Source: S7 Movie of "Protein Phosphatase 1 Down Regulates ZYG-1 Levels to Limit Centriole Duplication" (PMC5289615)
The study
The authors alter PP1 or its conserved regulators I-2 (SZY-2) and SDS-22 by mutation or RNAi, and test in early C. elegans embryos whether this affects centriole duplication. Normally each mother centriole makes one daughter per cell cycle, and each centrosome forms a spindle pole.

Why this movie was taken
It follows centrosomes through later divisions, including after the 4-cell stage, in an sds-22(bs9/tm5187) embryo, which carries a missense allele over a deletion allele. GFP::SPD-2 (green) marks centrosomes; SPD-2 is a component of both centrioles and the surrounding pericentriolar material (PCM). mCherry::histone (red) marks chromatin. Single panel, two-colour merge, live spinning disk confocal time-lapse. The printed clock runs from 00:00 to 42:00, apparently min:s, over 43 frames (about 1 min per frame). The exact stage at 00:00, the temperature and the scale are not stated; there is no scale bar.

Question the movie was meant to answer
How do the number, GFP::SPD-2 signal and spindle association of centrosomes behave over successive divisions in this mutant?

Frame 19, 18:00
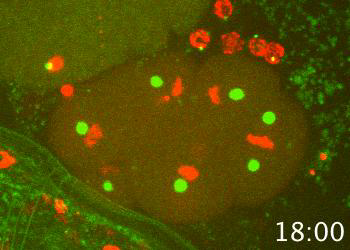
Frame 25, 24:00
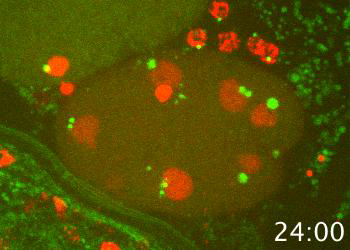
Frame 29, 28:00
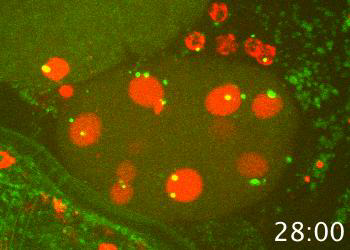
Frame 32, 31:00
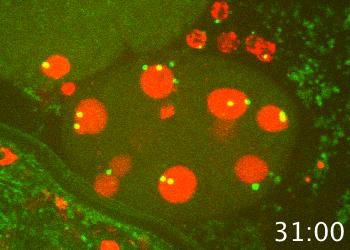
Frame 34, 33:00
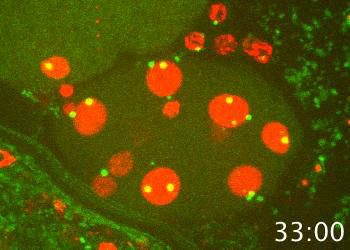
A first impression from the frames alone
A probable engulfed second polar body may decondense, round up and re-condense on its host's cell-cycle schedule. Seen: the arc-shaped condensed chromatin fades among the nuclei by 04:00, and faint traces appear between ABa and EMS at 12:00-13:00. A small piece appears beside EMS's anaphase set at 18:00, then a large, bright, knobbed body at 19:00. It merges visually with the MS nucleus at 25:00-30:00, stands apart at 31:00, becomes a smooth sphere by 37:00, condenses with MS chromosomes at 38:00 and stays off the spindle to 42:00. Established: second polar bodies are normally internalised and degraded. Inference: the traces link it to the arc, and the rounding and timed condensation suggest that this chromatin gained exchange with host cytoplasm and was treated like a micronucleus instead of being digested. A real EMS micronucleus is the rival, but the body at 19:00 outshines EMS's own chromatin sets.

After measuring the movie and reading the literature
Likely discarded egg chromosomes change at host mitosis
In one mutant worm embryo, a bright clump of chromatin that looks like the egg's discarded second polar body rounded up beside the nucleus of the cell MS and broke into chromosome-like pieces in the same minute as that nucleus entered mitosis; this happened once, and ordinary digestion of the clump is not excluded.

What would settle this could not be run: the movie has no membrane, lamin or lysosome marker and no z-stack, and this is one body in one embryo, beside one mitosis. Of three such bodies followed past a neighbouring mitosis in the movies opened, only this one broke up as described.

A worm egg discards chromosomes into the second polar body, which a blastomere normally engulfs and digests. In this sds-22 embryo a condensed arc lies among the four nuclei at the start and fades from view by frame 7. Weak traces appear in frames 12-15, and in frames 18-20 a bright ring arrives at the anterior EMS spindle pole. By frame 22 it reads at least 483, against about 200 for each EMS daughter nucleus (saturated). Second polar bodies in S5 and S6 are likewise bright rings or crescents. The body at 19:00 is therefore probably the polar body, although its path from the arc is broken.

It stays dense to frame 27, is confused with the MS nucleus in frames 28-31, and is separate from frame 32, with lower signal than before (218, from 448 in frame 22). It then grows unevenly to a smooth sphere of 368 in frame 38. In frame 39, when MS chromosomes first appear condensed, it becomes irregular, and by frame 40 it is a lobed strand of 176. MS drops from 1758 to 334, while two interphase nuclei lose only 5% and 9%, so the whole field did not refocus. The strand stays off the plate and fades to 51 by frame 43, which digestion or focus could also produce.

Published work offers an ordinary reading: polar-body histone disperses into a filled sphere about 10 min after engulfment (PMC11581207), and the phagosome later tubulates into vesicles (PMC6677802). That accounts for sphere, fragments and fading, but not for breakup in the minute of MS mitotic entry. In wild-type S1 a comparable sphere stays smooth beside a mitosis; in S5 the body rounds up instead. Host cells there are not identified by membrane markers.

S9 Fig shows this body unlabelled and stops at 34:00; the passages read discuss only centrosomes. What is left as possibly new is the timing. I put access to host cytoplasm at about 35%, coincident phagolysosomal breakdown at 30%, two confused bodies at 20%, an EMS micronucleus at 10% and artefact at 5%. No role for sds-22 is claimed.

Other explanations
(a) Normal phagolysosomal clearance, coincidentally timed: about 30%. For: after corpse-membrane breakdown histone disperses to fill the phagosome, 10+/-3 min after engulfment (PMC11581207), and the phagosome later tubulates into small vesicles (PMC6677802). Predicts condensed body, smooth sphere, fragments and fading, all seen. Against: does not predict breakup at the frame of MS mitotic entry; published histone loss is slow (86+/-19 min after engulfment).
(b) Two bodies confused: the polar body leaves view at frames 28-31 and a micronucleus is seen from frame 32: about 20%. For: the continuity gap; drop from 448 to 218 across it; multipolar ABa division. Against: strand about 0.6 of the MS plate signal with the MS plate not short relative to E (saturated, so weak).
(c) EMS micronucleus throughout: about 10%. Against: too bright and dense in frames 20-27 while both sister nuclei decondense.
(d) Focus, overlap or other artefact behind the sequence: about 5%. Some fading (frames 18-20, 31, 43) probably is focus; a local z-movement of the body cannot be excluded.

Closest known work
Nearest: PMC11581207 (opened, selected passages). Second polar body usually engulfed by AB cells; chromosomes stay condensed in the phagolysosome, histone then disperses 10+/-3 min after engulfment and disappears at 86+/-19 min. Same: condensed body to smooth sphere. Left as possibly new: breakup into a chromosome-like strand at the frame of MS mitotic entry (n = 1).
PMC6677802 (opened, selected passages): tracks the second polar body with mCh::H2B, filled sphere after corpse-membrane breakdown, tubulation into vesicles. Could explain sphere and fragments; no cell-cycle timing in the passages read.
PMC4521082 (not opened, abstract only): condensation and decondensation of embryo chromosomes depend on replication; background.
PMC6679434 (not opened, abstract only): micronuclei in HeLa mitosis; analogous.
The Cell Rep 2018 polar-body clearance paper cited in PMC11581207 was not found by my searches and not read, so absence from print is not established.

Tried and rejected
Global refocus at frame 39: rejected, two nuclei in interphase lose only 5% and 9% over frames 38-40; local z-movement is not excluded. Body as a fragment of EMS chromosomes at 19:00: disfavoured by brightness. Green bleed-through or a centrosomal body: not supported, green at the body 71-92 against 75-81 background. General response to neighbouring mitosis: not seen in S1 or S5. The EMS mitosis is uninformative, as the body was already condensed. Absolute DNA content: not attempted, red saturates. Nine searches found no match.

